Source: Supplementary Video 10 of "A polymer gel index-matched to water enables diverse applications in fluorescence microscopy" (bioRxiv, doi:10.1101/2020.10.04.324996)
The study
The authors test BIO-133, a UV-curable polymer with a refractive index close to water, for mounting and imaging cells, fly tissue and C. elegans, including during chemical or light stimulation.

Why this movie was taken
It is part of the chemical stimulation tests. A C. elegans expressing the calcium sensor GCaMP2.2b (brighter when calcium rises) in AWA chemosensory neurons (strain NZ1091) is held in a PEG-DA hydrogel disk over a microfluidic channel and imaged through a BIO-133 membrane. The stimulus is a 20 s pulse of 1.1 µM diacetyl, which must diffuse into the gel. Left: grayscale lateral maximum projection, single-view diSPIM, about one volume per second; the clock runs from 1 s to 45 s. Red box: dendrite; magenta box: soma. Right: dF/F0 plots for the two boxes, already complete in the first frame, with a bar marking the diacetyl pulse (it appears to start about 6 s into the plot). Scale bar 10 µm.

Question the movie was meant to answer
Does GCaMP fluorescence in the soma and dendrite change around diacetyl exposure, and with what time course in each region?

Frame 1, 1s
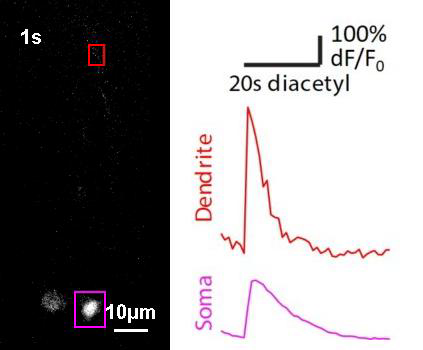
The AWA olfactory neurons are at rest, before diacetyl arrives. AWA is a left-right pair in the worm's head; each cell sends a long dendrite to the nose, where its cilium meets odours. Other work shows that diacetyl binds the receptor ODR-10 on the cilium, and that G-protein signalling opens TRPV channels (OSM-9/OCR-2). The resulting depolarization opens voltage-gated calcium channels, including EGL-19, so calcium can rise well away from the cilium and help drive attraction to the odour.

At 1 s the boxed soma is clearly visible while its dendrite, some 75 µm away at the sampled site, barely rises above noise. This need not mean that the soma holds more calcium: a cell body packs far more GCaMP into the light path than a thin process. The dimmer, more diffuse cell body beside it is probably the other AWA, perhaps deeper or expressing less sensor.

The pulse will test whether the gel-held neuron still senses odour, and how the calcium signal differs between dendrite and soma. The finished plots already show a sharp, brief dendritic rise and a smaller, slower-decaying somatic one; the images have yet to show either. Both traces drift down before the pulse, perhaps through bleaching or settling calcium.

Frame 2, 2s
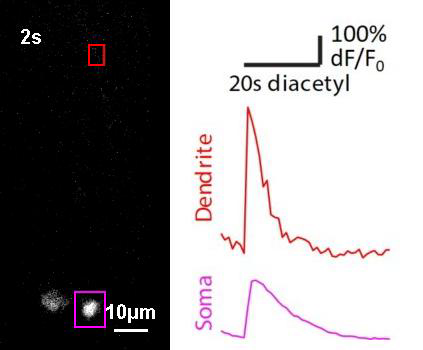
The AWA neurons stay at rest, with no calcium rise in this second, as expected with the diacetyl pulse still about 4 s away. GCaMP in the boxed soma dims slightly, matching a fall of about 5% of F0 in its trace, while its outline stays the same. The few dendritic specks seen at 1 s also weaken a little. A drop in both compartments suits a shared slow decline, but one second is too short to tell bleaching from settling calcium.

The neighbouring cell does the opposite and brightens by roughly a third. A shared loss of light therefore cannot explain everything here; a slight shift of that cell into the imaged volume or a small change of its own are both possible.

The boxed soma keeps its position within a small fraction of its width, so the gel is holding the head nearly still. That matters for what follows: if the soma stays put, a later brightening is more likely to report calcium than movement.

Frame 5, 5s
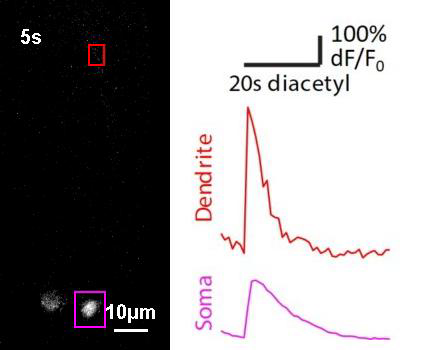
The AWA neurons are still unstimulated, but GCaMP in the boxed soma dims slightly and steadily from 2 s to 5 s. Its bright core turns greyer while its outline and position hold, so the cell drifting out of the imaged volume is an unlikely cause. The neighbouring cell body fades a little too, pointing to something both cells share.

Bleaching of the sensor is one candidate; another is calcium settling from a raised level, perhaps after the imaging light came on or the worm was handled. The plotted somatic trace falls by roughly 20% before the pulse, yet ends the recording near that same low level and nearly flat. Steady bleaching alone would probably have carried it lower, so an early settling of calcium or a fast-bleaching fraction of the sensor fits better, though neither is proven.

The dendrite remains within noise, with no sign of a calcium rise before diacetyl.

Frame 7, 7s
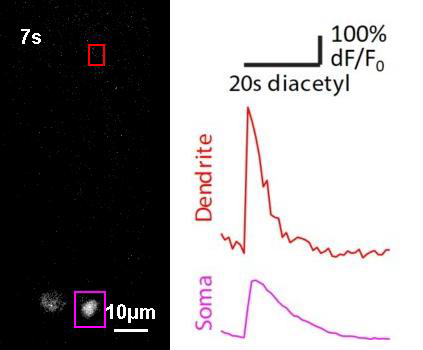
The AWA neurons have reached the edge of the diacetyl pulse without yet responding. If the plots begin at clock 1 s, the bar starts at about 7 s, a second later than the 2 s note implied. GCaMP in the boxed soma has dimmed only slightly since 5 s, matching the low point of its trace, while the dendrite shows no continuous line above scattered specks.

This frame is therefore the baseline. The traces place the dendritic jump within roughly the next second, so the odour probably crosses little gel to reach the nose. A molecule as small as diacetyl diffuses tens of micrometres in about a second, and in other recordings AWA responds to nanomolar diacetyl, so the cilium need not wait for the full 1.1 µM. With volumes only once per second and the pulse's arrival at the nose not measured here, neither the diffusion delay nor the cell's own latency can be separated.

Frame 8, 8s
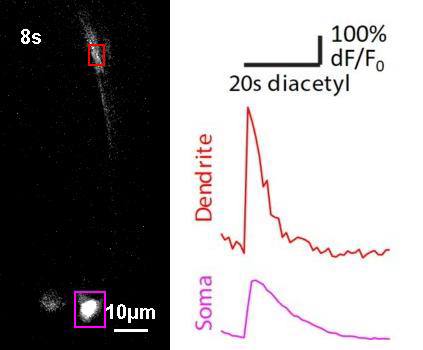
The boxed AWA neuron now responds to diacetyl: within one volume, calcium rises in both its dendrite and its soma. GCaMP reveals the dendrite as a continuous process, brightest toward the nose and fading to a trace just above noise near the cell body, while the soma jumps well into display saturation. Its apparent enlargement is probably dim cytoplasm becoming visible, since the cell has not moved.

Calcium diffusing down some 75 µm of buffered dendrite would probably take many seconds. More likely, depolarization from the cilium spread electrically and opened voltage-gated channels along the cell; elsewhere, AWA fires calcium-mediated action potentials in response to odour (PMC7704255). The faint stretch near the soma may be thin, hold little sensor or admit less calcium. The trace puts the boxed dendrite at its peak now, with the soma peaking a second or two later, consistent with slower filling of a larger volume.

A second, fainter and blurrier strand lights up beside the dendrite. It could be the dendrite of the other AWA lying deeper, or scattered light from the first. The neighbouring cell body does not brighten, weakening my guess that it is the other AWA.

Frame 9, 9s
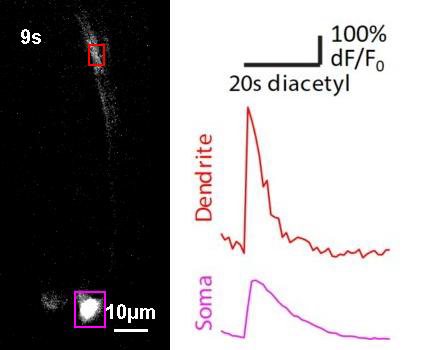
The responding AWA neuron now splits in its timing: calcium is still climbing in the soma while the boxed part of the dendrite, toward the nose, has passed its peak. GCaMP saturates a larger part of the cell body than at 8 s, and the somatic trace is near its maximum, whereas the boxed dendrite's trace has lost about a tenth of its rise. Diacetyl should still be flowing, so that fall probably reflects clearance outpacing a declining influx, perhaps through channel inactivation or early adaptation.

The middle dendrite still brightens, and the stretch just traceable at 8 s now forms a faint, broken line reaching almost to the soma. Calcium therefore keeps rising for longer in the middle and near the cell body than at the boxed site, perhaps because entry lasts longer there. A calcium front travelling down the dendrite is unlikely, because every stretch and the soma had already begun to brighten at 8 s.

The blurrier strand beside the dendrite brightens strongly too. The neighbouring cell instead becomes dimmer, to about two thirds of its level just before the pulse.

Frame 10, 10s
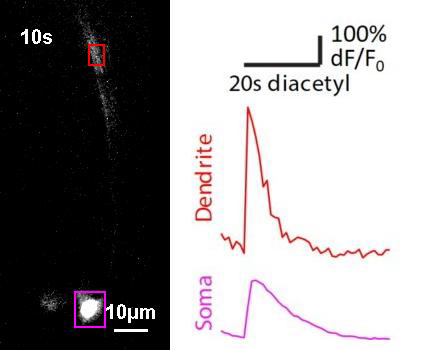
The AWA neuron's compartments move further apart: calcium falls in the dendrite toward the nose while the middle dendrite and the soma hold near their peaks. GCaMP dims in the boxed region and just beyond it, but the middle stretch is almost unchanged from 9 s, and the faint line toward the soma, though weaker, still stands clear of noise nearest the cell body. The decline thus begins at the nose end rather than everywhere at once.

The soma's core remains saturated, so the image cannot show small changes, but its trace is flat here, suggesting that calcium entry and removal nearly balance. The boxed dendrite's trace has already lost about a fifth of its rise. A thin process has much membrane for its volume, so pumps and exchangers probably clear it faster, though prolonged entry or release from stores in the soma could also contribute. Slow unbinding by the sensor alone is a poor explanation, since both regions carry the same GCaMP.

The pulse should run until about 27 s, so this decline starts well before diacetyl is withdrawn. The neighbouring cell stays at its dimmer level.

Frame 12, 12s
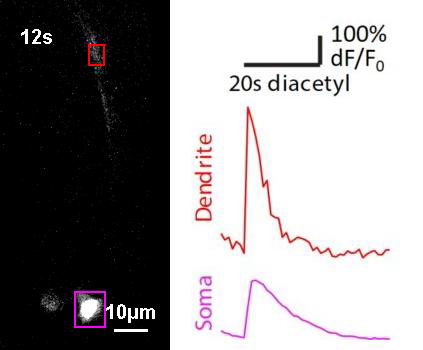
The AWA dendrite is clearing calcium quickly, while its soma has only just begun to recover. By 12 s the boxed dendrite's trace has lost more than half its rise; the middle stretch has also dropped, but by less, having started its fall later. GCaMP leaves only a barely detectable remainder near the cell body. The soma's core stays saturated, hiding its fall, but its trace has dropped by only about a tenth.

The dendrite now dims along its visible length with no bright front moving toward the soma, so its calcium is probably being pumped out or sequestered locally. Bleaching cannot easily explain such uneven losses under the same light.

Diacetyl should still be present for about 15 s, so influx must be weakening. In freely supplied odour AWA behaves similarly, rising fast and desensitizing within 10 s at 1.15 µM diacetyl (PMC6894930), and normal desensitization needs the receptor kinase GRK-2 (PMC11593760). Calcium-channel inactivation or potassium-driven repolarization could also contribute here. The neighbouring cell stays dim, with no calcium rise.

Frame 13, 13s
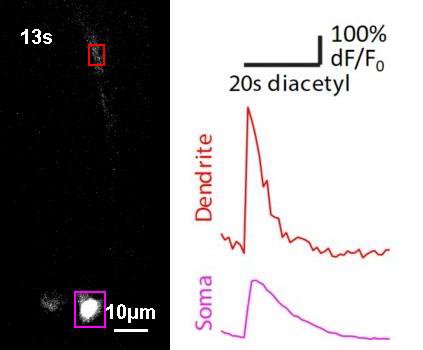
The AWA soma continues its slow recovery from 12 to 13 s, while the boxed part of the dendrite briefly stops falling. GCaMP's saturated core in the soma becomes slightly smaller and rounder and the faint cytoplasm around it dims, in line with a trace now roughly 15% below its peak. That edge is the only part of the soma where the image can show calcium declining.

The dendritic trace levels off or ticks up here before resuming its steep fall at about 14 s. The boxed dendrite looks little changed, yet its middle stretch dims further. A small renewed calcium entry, such as a weak second depolarization, is possible with diacetyl still flowing. However, the uptick is about the size of the trace's baseline flicker and has no counterpart in the middle dendrite or the soma, so noise in a thin, dim process is the safer reading. The neighbouring cell keeps to the dimmer level it reached at about 9 s.

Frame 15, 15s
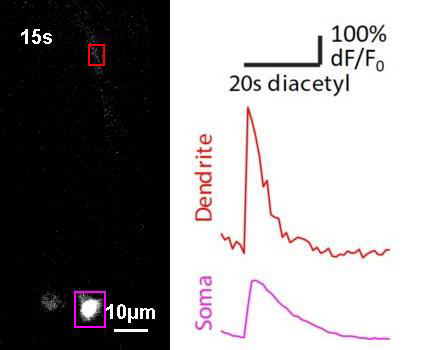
The AWA dendrite has now cleared most of its calcium, while the soma is still well above rest. The trace in the boxed dendrite falls from about half its rise at 13 s to about a quarter at 14 s, then nearly levels. GCaMP there fades to scattered specks, and the middle stretch is a faint streak still distinguishable from noise. The 14 s value falls close to a smooth continuation of the earlier decline, which supports reading the 13 s uptick as noise.

In the soma, the display-saturated core keeps shrinking and the trace is now roughly a quarter to a third below its peak. The soma's calcium is therefore falling, only more slowly. Its larger volume per unit of membrane remains the likeliest reason; slow exchange with the nucleus might add to the delay, but these images cannot separate the two.

Both compartments are recovering with about 12 s of the pulse left, so this AWA neuron reports odour onset more strongly than its continued presence. The neighbouring cell stays dimmer than before the pulse and shows no rise.

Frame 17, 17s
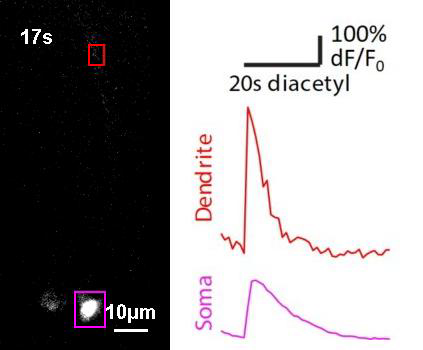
The AWA dendrite has returned calcium to near its resting level with about 10 s of diacetyl still to run, while the soma keeps more than half its rise. The boxed dendrite's trace holds near a quarter of its rise through 16 s, then drops to about a tenth, within its pre-pulse range. GCaMP there thins to a few specks, leaving barely a streak in the middle stretch.

The 17 s value fits a roughly exponential decay with a half-time near 3 s, so the preceding shelf and step could be noise or a brief residual influx; the soma shows no matching step. Its trace falls smoothly, to a little over two fifths below its peak, while its display-saturated core shrinks slightly.

Small C. elegans neurons are often modelled as electrically compact. If AWA is too, voltage alone could not easily explain this separation, favouring local differences in calcium channels or clearance. The neighbouring cell remains at its dimmer level.

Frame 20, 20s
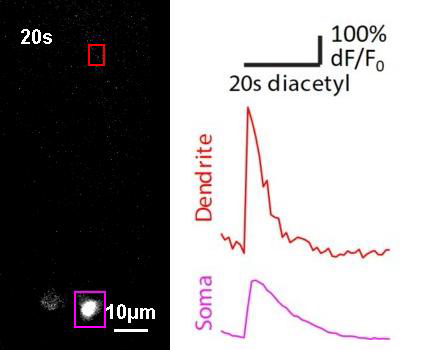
The AWA soma carries on clearing calcium and passes below half its peak rise at about 18 to 19 s, while the dendrite sits near rest. By 20 s the somatic trace keeps roughly 40% of its rise, and GCaMP's saturated core is smaller and rounder, with dimmer cytoplasm around it. Once under way, this fall has a half-time of about 6 s, roughly twice the dendrite's, so slower recovery adds to the earlier plateau in making the somatic signal outlast the dendritic one.

The boxed dendrite's slight brightening at 18 s is gone by 19 s and no larger than its pre-pulse flicker, so it is not a second response. The smooth somatic decline likewise gives no sign of a large new calcium entry, although diacetyl should still flow for about 7 s. Brief electrical spikes could go unseen at one volume per second. The lingering somatic calcium is therefore probably the tail of the onset response. The neighbouring cell dips further at 19 s and partly recovers by 20 s, still below its pre-pulse brightness.

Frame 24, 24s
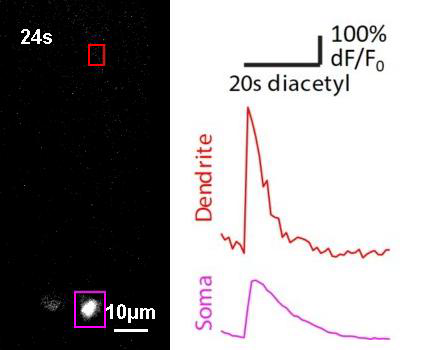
The AWA soma keeps clearing calcium, but more slowly, while the dendrite stays near rest with about 3 s of diacetyl left. GCaMP's saturated core narrows and the dim cytoplasm around it shrinks, and the somatic trace falls from roughly 40% to a little over a quarter of its rise. The core is still much brighter than before the pulse, so the soma has not recovered.

This stretch falls slightly more slowly than the 6 s half-time I gave at 20 s, so one exponential is only a rough description. Clearance may weaken as calcium nears rest, or continuing diacetyl may sustain a small influx. If influx mattered much, the decline should steepen after odour removal, yet the trace shows no obvious break near 27 s; slow washout from the gel could blur one.

The boxed dendrite shows only noise-level specks. The neighbouring cell is now at about half its pre-pulse brightness on this display, which exaggerates losses in dim cells. Bleaching or slight movement could do this. In other work AWC and ASK neurons are inhibited by 1.15 µM diacetyl (PMC6894930), so off-target sensor in such a cell is another possibility, but a speculative one.

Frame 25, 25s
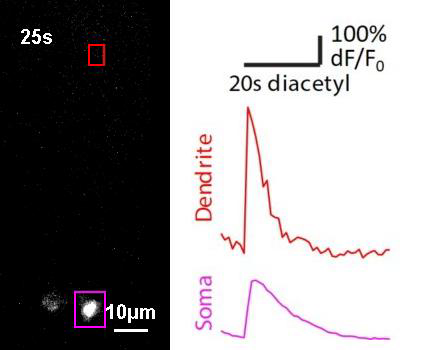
The AWA soma continues its slow calcium recovery with about 2 s of diacetyl left, and nothing new begins in it during this second. GCaMP's saturated core changes little while the somatic trace slips to roughly a quarter of its rise. The cell shifts by only a few tenths of a micrometre, so continued calcium clearance explains this better than drift.

The boxed dendrite's trace drops by a few percent of its peak rise, ending a shallow shoulder from about 20 to 24 s, but the step is no bigger than its pre-pulse flicker. The image shows only noise there, so the shoulder is weak evidence for a residual influx.

The neighbouring cell brightens by about half, its largest one-second gain since the start of the recording, yet stays well below its pre-pulse level. With diacetyl still flowing this is not a response to odour removal. Because it coincides with the small shift of the soma, movement of a deeper, blurrier cell into better view is a likely cause; this partial recovery also means steady bleaching alone did not dim it.

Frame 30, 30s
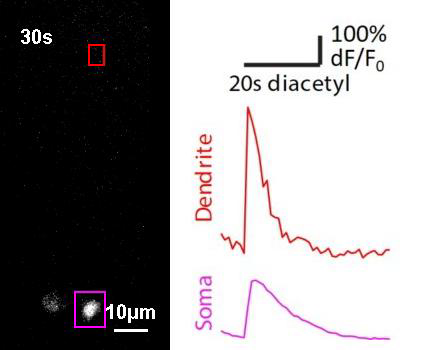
The AWA soma nears its resting calcium level as the diacetyl pulse ends at about 27 s, and neither compartment gives a visible response to odour removal. GCaMP's saturated somatic core shrinks and by 30 s breaks into grainy grey, while the somatic trace falls from roughly a quarter to about a tenth of its rise. The boxed dendrite stays within noise.

The somatic trace falls almost linearly through 27 s. Relative to what remains, that is faster than the slow tail I described at 24 s, so weakening clearance now looks less likely. Loss of a small diacetyl-driven influx could contribute, but without a clear break the timing cannot prove it. GCaMP also binds calcium cooperatively, so its fluorescence can drop disproportionately at low calcium, and the remaining fraction depends on a baseline that was itself drifting.

The neighbouring cell holds roughly the level it regained at 25 s, through odour removal and up to 30 s. It neither climbs further nor exceeds its pre-pulse brightness, so this is not a delayed diacetyl response.

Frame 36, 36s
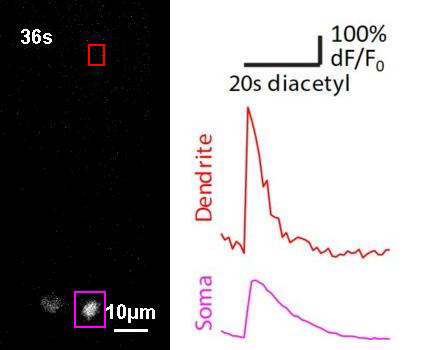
The AWA soma completes its calcium recovery, bringing the whole recorded cell back to its pre-odour level by 36 s, about 9 s after the pulse ended. GCaMP in the soma fades from a bright core to an even, grainy grey, with position and outline held. Its trace loses most of the remaining tenth of its rise by about 33 s, then flattens to its 7 s baseline.

That flattening probably means clearance now only balances resting calcium entry, though calcium may also have dropped below GCaMP's sensitive range. The return to baseline, without going far below it, further argues against the early decline being steady bleaching; slight bleaching could still hide a little residual calcium.

The boxed dendrite stays within noise, so neither compartment shows a delayed response to odour removal. The neighbouring cell holds the partly recovered level it reached at 25 s, below its pre-pulse brightness. A late diacetyl response there is unlikely and its identity as the other AWA more doubtful.

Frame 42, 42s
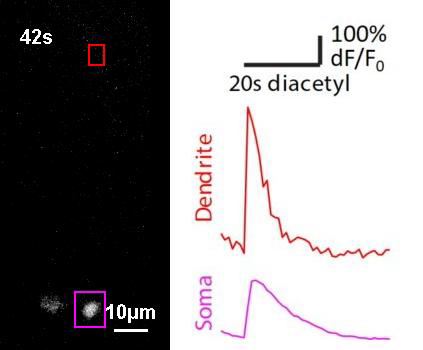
The AWA neuron stays at rest from 36 to 42 s, now about 15 s after the pulse ended, with no rebound and no spontaneous calcium event large enough to see. GCaMP in the boxed soma remains an even, grainy grey in the same place. The boxed dendrite shows only isolated specks, and the small ups and downs in its trace are no larger than its pre-pulse flicker.

The somatic trace sinks only a few percent of F0 over these six seconds, ending barely below its 7 s level, whereas it lost roughly 20% in the six seconds before the pulse. Under the same light, steady bleaching should not slow that much, so this strengthens the case for calcium settling, or a fast-bleaching fraction, early on.

Resting calcium does not show that the cell is ready to respond again. Adaptation in the cilium could outlast the calcium signal, and only a second pulse would test that. The neighbouring cell still shows only flicker.

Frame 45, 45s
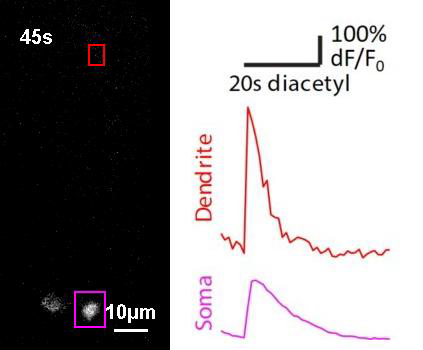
The AWA neuron ends the recording at rest, about 18 s after the pulse, with no late calcium event in either compartment. GCaMP in the boxed soma changes only in grain, in line with its flat trace, and the dendrite's final uptick at 44 s is no larger than its pre-pulse flicker. The neighbouring cell ends a little below its brightness just before the pulse, having dimmed during the odour and partly recovered; it never rose with the responding neuron.

Both compartments therefore responded to odour onset: the dendrite rose by roughly 500% dF/F0 within about a second and was near rest by 17 s, whereas the soma rose by roughly 200%, peaked a second or two later and took until about 33 s to recover. The middle dendrite fell between these, holding its peak a second or two longer than the boxed site. The larger dendritic ratio need not mean more calcium, because it depends on a very dim baseline.

The tight timing suggests that diacetyl crossed the gel and the cilium still worked. However, this is one pulse in one animal, and without a buffer-only switch a response to flow cannot be strictly excluded.

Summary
AWA neurons detect diacetyl at a cilium in the nose. In other work, ODR-10 signalling opens TRPV channels there, and the resulting depolarization recruits voltage-gated calcium channels such as EGL-19. Here GCaMP reports calcium only in the dendrite and soma, so those upstream steps are inferred.

From 1 to 7 s the boxed neuron was at rest, its signal slowly falling, by about 20% of F0 in the soma and about 50% in the noisier dendrite. Such unequal losses fit settling calcium better than bleaching. By 8 s, about a second after the pulse began, calcium had risen in both compartments and, faintly, along the dendrite between them. The boxed dendrite peaked then and was near rest by 17 s. The middle dendrite peaked at 9–10 s. The soma peaked at about 9–10 s, passed half its rise at 18–19 s and recovered by about 33 s.

Most of the dendritic signal, and roughly three quarters of the somatic signal, was gone before odour removal at about 27 s. Influx therefore probably weakened despite continued odour, while clearance worked faster in the thin dendrite. Neither compartment responded visibly to removal, and both stayed quiet to 45 s.

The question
Yes: GCaMP fluorescence rises in both regions at diacetyl onset, with different time courses. The images at 7 and 8 s show the joint onset, those from 9 to 17 s show the dendrite fading while the soma stays bright, and those from 20 to 36 s show somatic recovery. The sizes, about 500% dF/F0 in the dendrite and 200% in the soma, come from the plots because the displayed soma saturates.

The movie answers clearly for this one pulse and animal. It answers only partly whether diacetyl itself is the cause, since there is no buffer-only switch, and volumes once per second cannot resolve which compartment rises first.

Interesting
The calcium response fades while diacetyl should still be flowing. Elsewhere AWA desensitizes within 10 s at 1.15 µM diacetyl (PMC6894930), and normal desensitization needs the receptor kinase GRK-2 (PMC11593760). Here the cause could be ciliary desensitization, calcium-channel inactivation or potassium-driven repolarization. I am confident of the decline but not the cause. A tracer dye could verify odour delivery, while voltage imaging and *grk-2* or channel mutants could separate these mechanisms.

The decline begins toward the nose: the boxed dendrite falls from 9 s while the middle dendrite holds until about 10 s and the soma longer still. Since all stretches had begun to rise by 8 s, electrical spread with locally different entry or clearance is likelier than a travelling calcium front; my confidence is moderate, because the stretch near the soma is very dim. Faster imaging with a co-expressed red reference, in wild type and *egl-19* reduction-of-function worms, would test this.

A fainter, blurrier strand beside the dendrite rises and falls with it. It may be the other AWA's dendrite lying deeper, or scattered light. The neighbouring cell body never brightens with the response; it dims during the pulse, is lowest at about 19–24 s, and steps partly back up at 25 s, before odour removal. Movement, bleaching plus movement, or an off-target cell that diacetyl inhibits could explain this. A similar dim, round body in the companion optogenetic movie does not respond with AWA either and simply fades, so it is probably not the second AWA, though its identity remains open. An AWA-specific red marker and repeated pulses would show whether the pair responds together.

